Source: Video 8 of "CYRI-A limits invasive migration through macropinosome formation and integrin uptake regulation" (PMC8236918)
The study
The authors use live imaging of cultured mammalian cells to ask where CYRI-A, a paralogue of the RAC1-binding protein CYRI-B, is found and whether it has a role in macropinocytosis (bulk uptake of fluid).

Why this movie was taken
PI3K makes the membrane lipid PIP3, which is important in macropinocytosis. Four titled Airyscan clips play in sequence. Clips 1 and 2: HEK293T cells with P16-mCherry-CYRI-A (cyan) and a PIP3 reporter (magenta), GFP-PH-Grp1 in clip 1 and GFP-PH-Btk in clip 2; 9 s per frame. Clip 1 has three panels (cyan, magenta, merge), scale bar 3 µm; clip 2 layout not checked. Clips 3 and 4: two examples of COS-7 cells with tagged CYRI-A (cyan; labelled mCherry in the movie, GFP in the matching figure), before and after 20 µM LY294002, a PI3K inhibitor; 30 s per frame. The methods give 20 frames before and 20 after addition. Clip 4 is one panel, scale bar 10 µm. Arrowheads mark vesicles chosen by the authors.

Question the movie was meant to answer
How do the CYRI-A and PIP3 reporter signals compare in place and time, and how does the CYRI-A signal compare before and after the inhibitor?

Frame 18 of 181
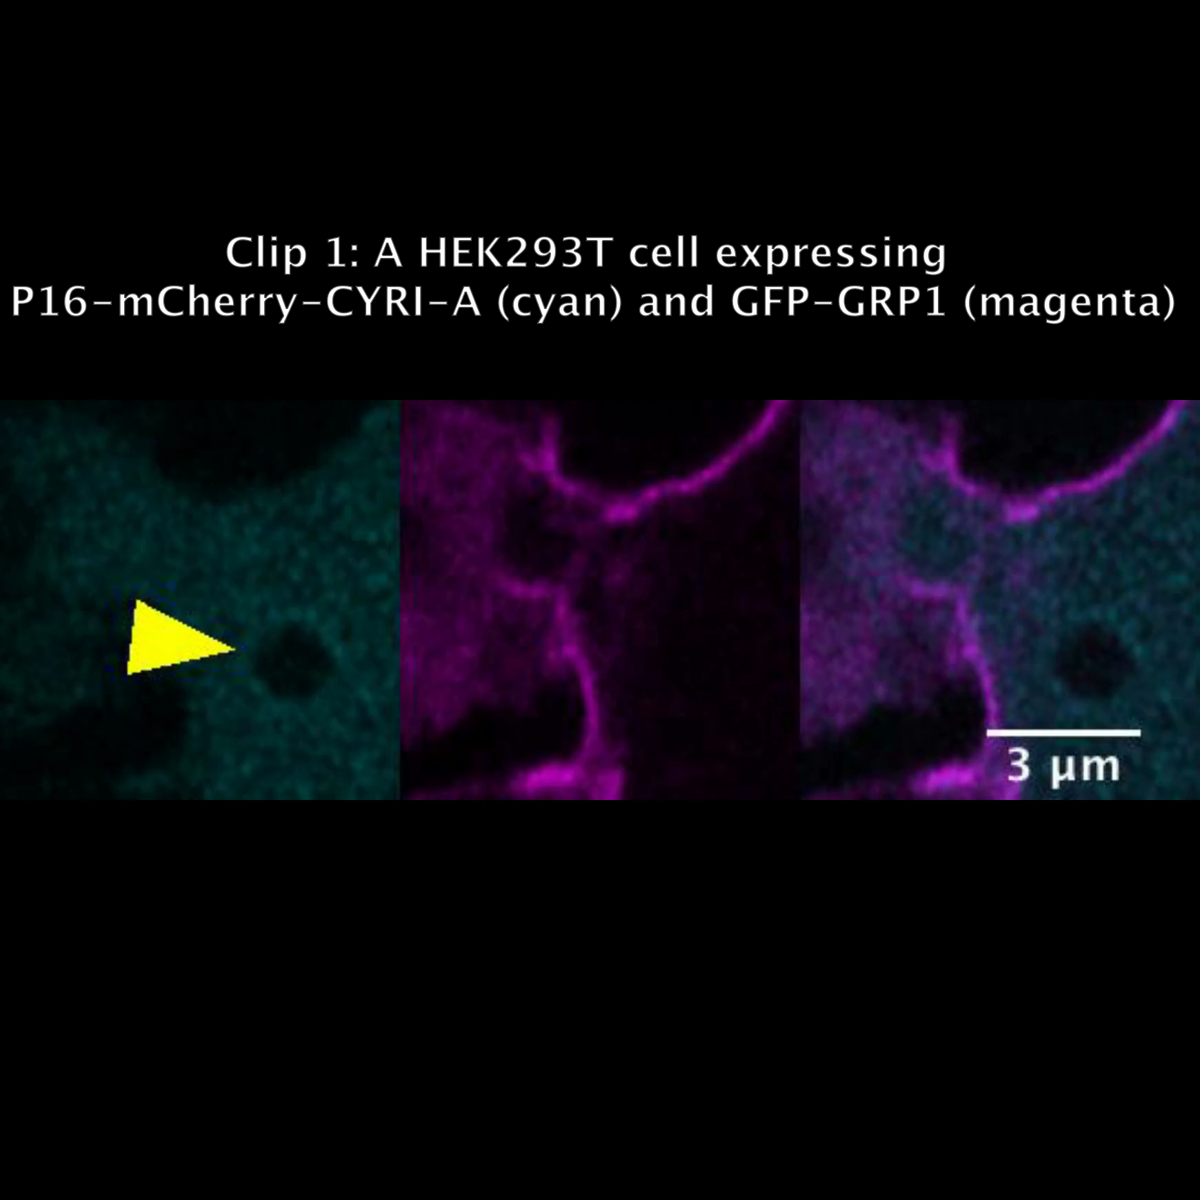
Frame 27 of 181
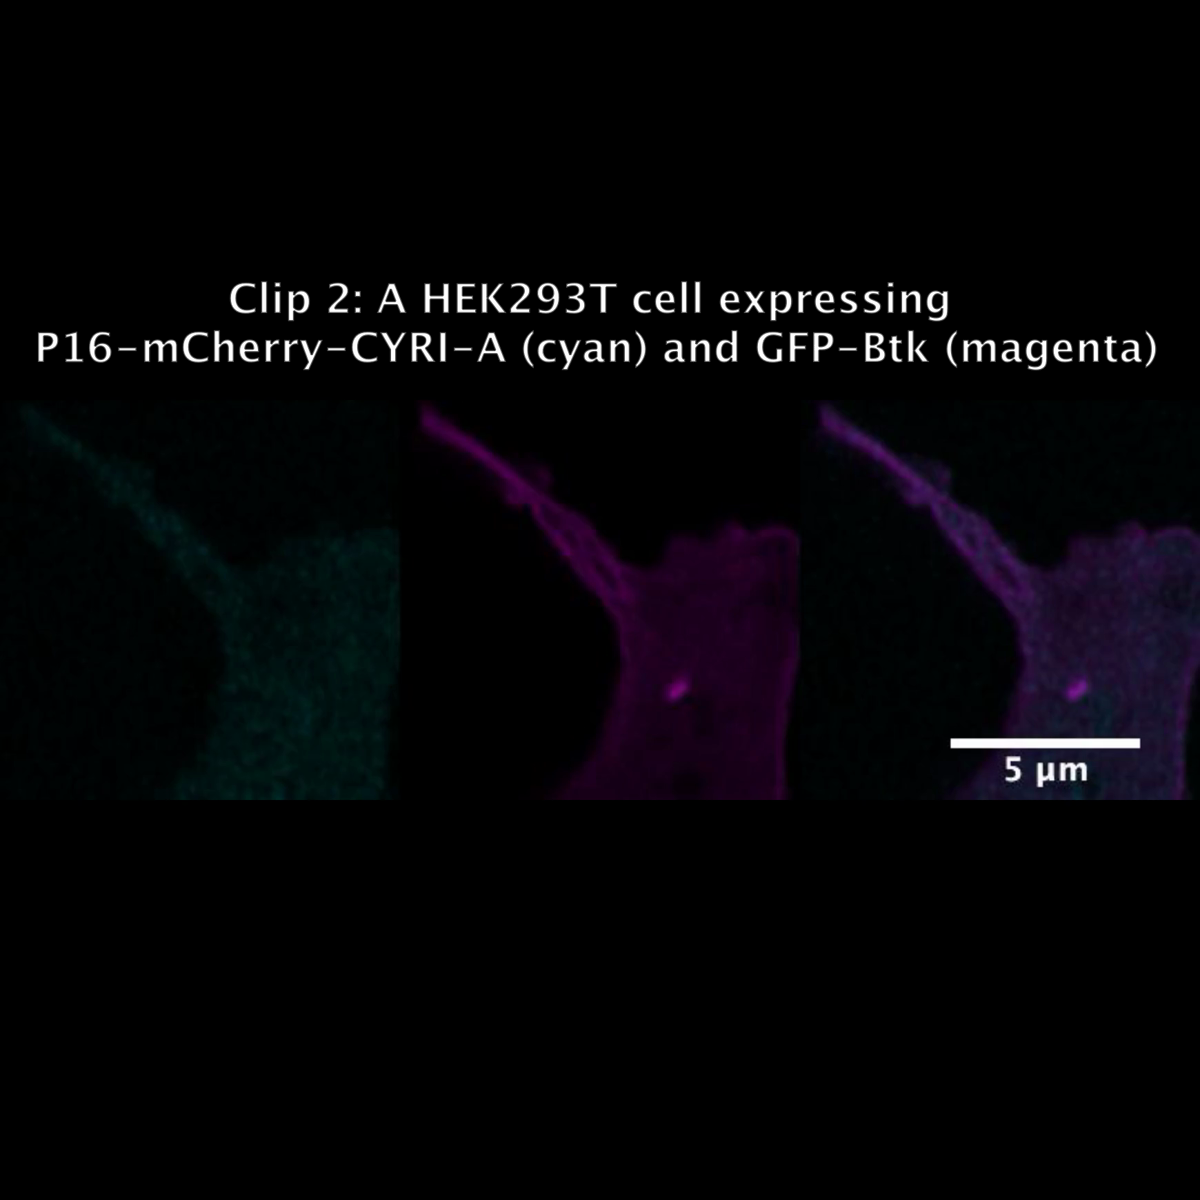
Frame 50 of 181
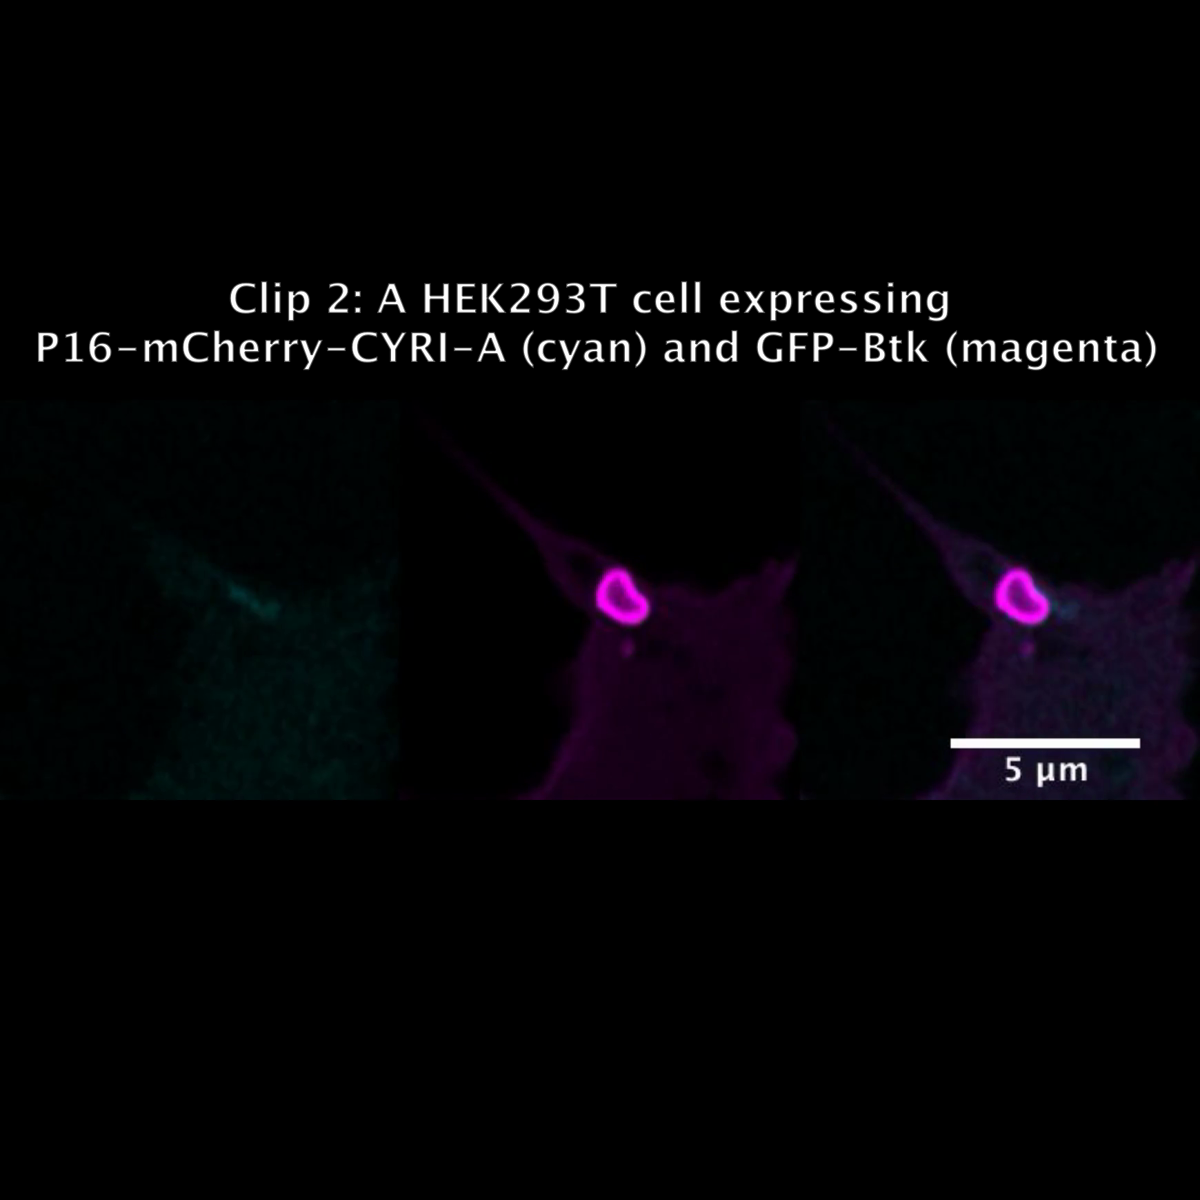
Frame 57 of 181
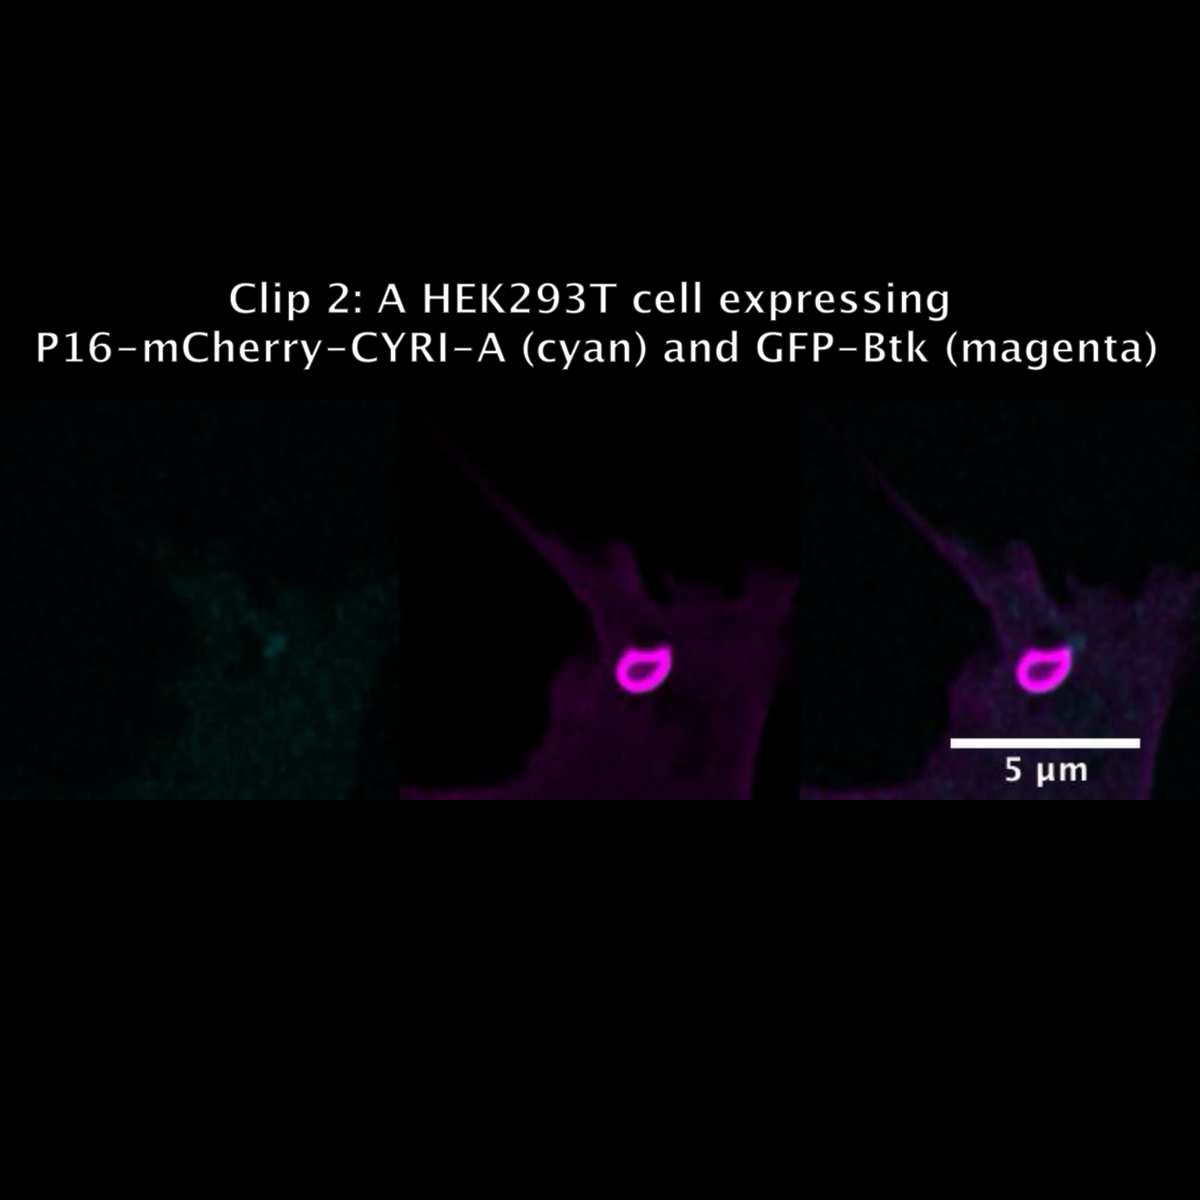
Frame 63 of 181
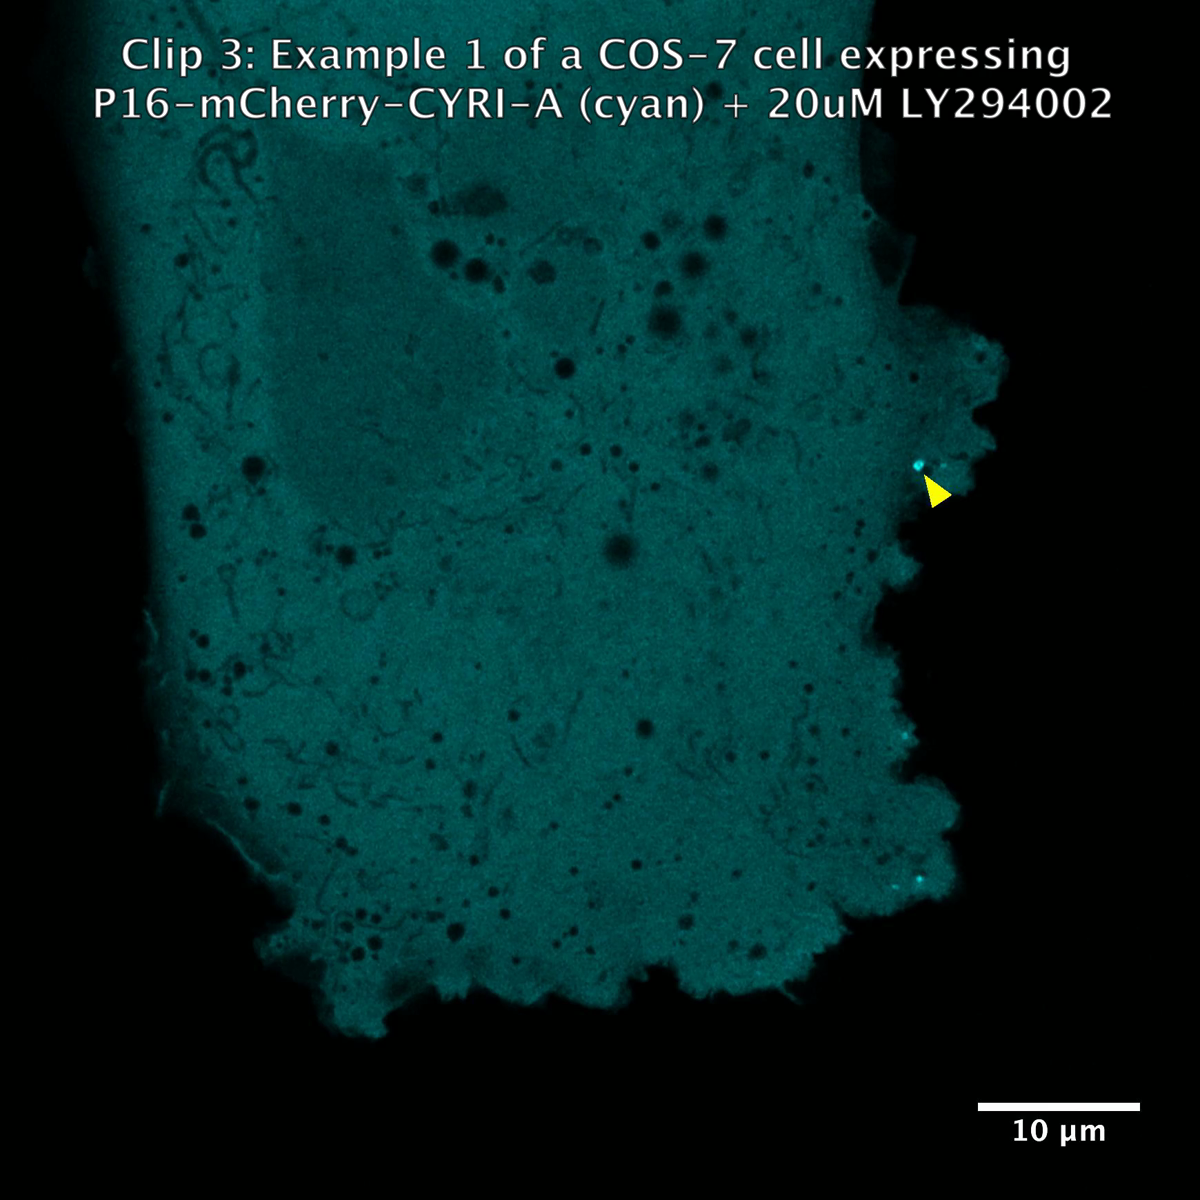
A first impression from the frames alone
Touching vesicles from one lamella take opposite states: one loads CYRI-A and loses PIP3, the other gains PIP3 beyond plasma membrane level and never forms a CYRI-A ring. Seen: at frame 36 the neighbour's PH-Btk rim is only moderately bright. By frames 41-57 it far exceeds the plasma membrane and stays bright as it moves into the cell body, while the CYRI-A-coated vesicle against it loses PH-Btk. Established: new macropinosomes usually lose PIP3 soon after closure. Inference: the rim brightening after the pocket forms suggests continued PI3K activity on the vesicle, missing phosphatase, or lipid concentrated as membrane area shrinks. The two vesicles could represent alternative stable states, with CYRI-A loading tied to leaving the PIP3/RAC1 state. This would fit CYRI-A, or what recruits it, helping to end PI3K signalling, but a single pair can't show cause.

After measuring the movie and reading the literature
Neighbouring vesicles: one keeps PIP3, other gains CYRI-A
In one pair of touching vesicles in one cell, one vesicle took on the protein CYRI-A and lost the signal for the lipid PIP3, while the other gained PIP3 signal for about two minutes and formed no CYRI-A ring in the 207 seconds filmed; why they differ was not tested.

Limits first: this is one pair of vesicles in one cell. The movies contain no fluid marker, z-stack or CYRI-A loss with a PIP3 reporter, so whether the vesicles were sealed, and why they differ, is untested.

New macropinosomes usually carry PIP3 briefly and then lose it; in this paper CYRI-A arrives as PIP3 leaves. In clip 2 (1 of 2 HEK293T PIP3 clips) the vesicle touching the arrowed one behaves differently. From frame 35 to 49 (126 s) its PH-Btk signal rose 2.7-fold by segmentation and 3.1-fold by a fixed disc, with a near-constant perimeter and no clipping during the steep rise. Its rim went from about three to about seven times the plasma-membrane edge. Its neighbour lost PH-Btk to surround level while CYRI-A rose and left. Several results limit this. The two already differed at frame 35. The PIP3 signal levelled off near frame 50 and fell 15-25% by frame 57. CYRI-A lay on the contact side and a streak lay close by at frames 46-57. What stands is that no complete CYRI-A ring formed in 207 s of view.

Real reporter gain, rather than membrane shrinkage, is supported in the section. Continued PI3K activity or missing phosphatase is inference. 'Alternative stable states' is weakened, not refuted: in one COS-7 cluster (Video 3 clip 8) PIP3 returned after CYRI-A, and the last two PIP3 peaks each preceded a CYRI-A peak by 18-36 s. That evidence is itself weak: 5-10% of circular shifts match it, and the first half shows no clear order. Clip 1 shows only the ordinary sequence, and Video 7 cannot test this.

Fig 7D prints the bright neighbour without comment; Fig 7F counts vesicles that acquire CYRI-A, with the longest wait about 155 s. The 207 s vesicle lies outside that range and its end was not filmed. The idea that CYRI-A dampens the pathway is the authors'.

Nearest in print, PI3K signal peaks around sealed macropinosomes and differs between neighbouring ruffles, Btk-PH spikes just after ruffle closure, and PIP3 probes persist and pulse on some phagosomes, explained there by re-opening. What is left as new is a single example of a long PIP3 phase without a CYRI-A ring, beside a sibling that loads CYRI-A. I call it a new case of a known kind. The next step is to count such vesicles with dextran present, with and without CYRI-A/B.

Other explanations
(1) Divergent fates or alternative stable states, with CYRI-A helping end PIP3 (about 15%). For: different from f35 and not converged by f57. Against: 1 pair, recording censored, and in 1 COS-7 cluster PIP3 returned after CYRI-A; causation untested. (2) Unsealed or re-opened invagination with sustained PI3K activity (about 18%). For: no fluid marker; PIP3 pulsing on phagosomes was tied to re-opening, and this could explain clip 8 too. Against: complete ring moves about 4 um inward, but z is not seen. (3) Focus change (about 8%). For: rim/centre contrast grows f35-39. Against: gain continues to f49 at constant area, neighbouring membranes stay sharp. (4) Membrane shrinkage: rejected in section, perimeter constant; 3-D area not measured. (5) Reporter overexpression prolonging PIP3 (about 4% alone): not testable.

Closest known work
PMC8236918 (source, searched and figures opened): same cell and the same PIP3-before-CYRI-A order; neighbour not discussed. Nearest other paper: PMC8355319 (opened by passages): PI3K probe peaks around macropinosomes after sealing, and neighbouring ruffles differ in PI3K signal and outcome; same post-closure rise and neighbour difference, but transient, macrophages, no CYRI. PMC4310286 (opened): YFP-BtkPH spike about 20 s after ruffle closure; same rise, brief. PMC12444860 (opened): PHAkt persists and pulses on about 12% of zebrafish neutrophil phagosomes, attributed to re-opening; same prolonged/recurrent vesicular signal, but minutes apart, phagosomes, no CYRI. PMC4179697 (opened, review): PIP3 removal by SHIP2, INPP4B, MTMRs. PMC10212538 (opened, CYRI review): RAC1-CYRI feedback; no sibling comparison in passages read. PMC6203803 (abstract only): PIP3-PTEN bistability at the plasma membrane. Left as new: one long PIP3 phase without a CYRI-A ring beside a sibling that loads CYRI-A.

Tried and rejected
Shrinkage (perimeter constant). Splices (Video 3 late frames all differ). Saturation as the source of the rise (0% clipped f35-38). Segmentation artefact (fixed disc and merge panel agree). Segmentation at f33-34 locked on wrong objects and was discarded; CYRI-vesicle values at f48-49 discarded (object mostly lost). Arrowheads masked. First-pass clip 8 correlation (r=0.51 at +36 s, but also 0.38 at -72 s) was confounded by fading CYRI-A background (83 to 22); normalising raised it to 0.73, still weak against shifts and absent in order in the first half. Video 3 decoded at every second frame; the ROI follows a changing cluster.

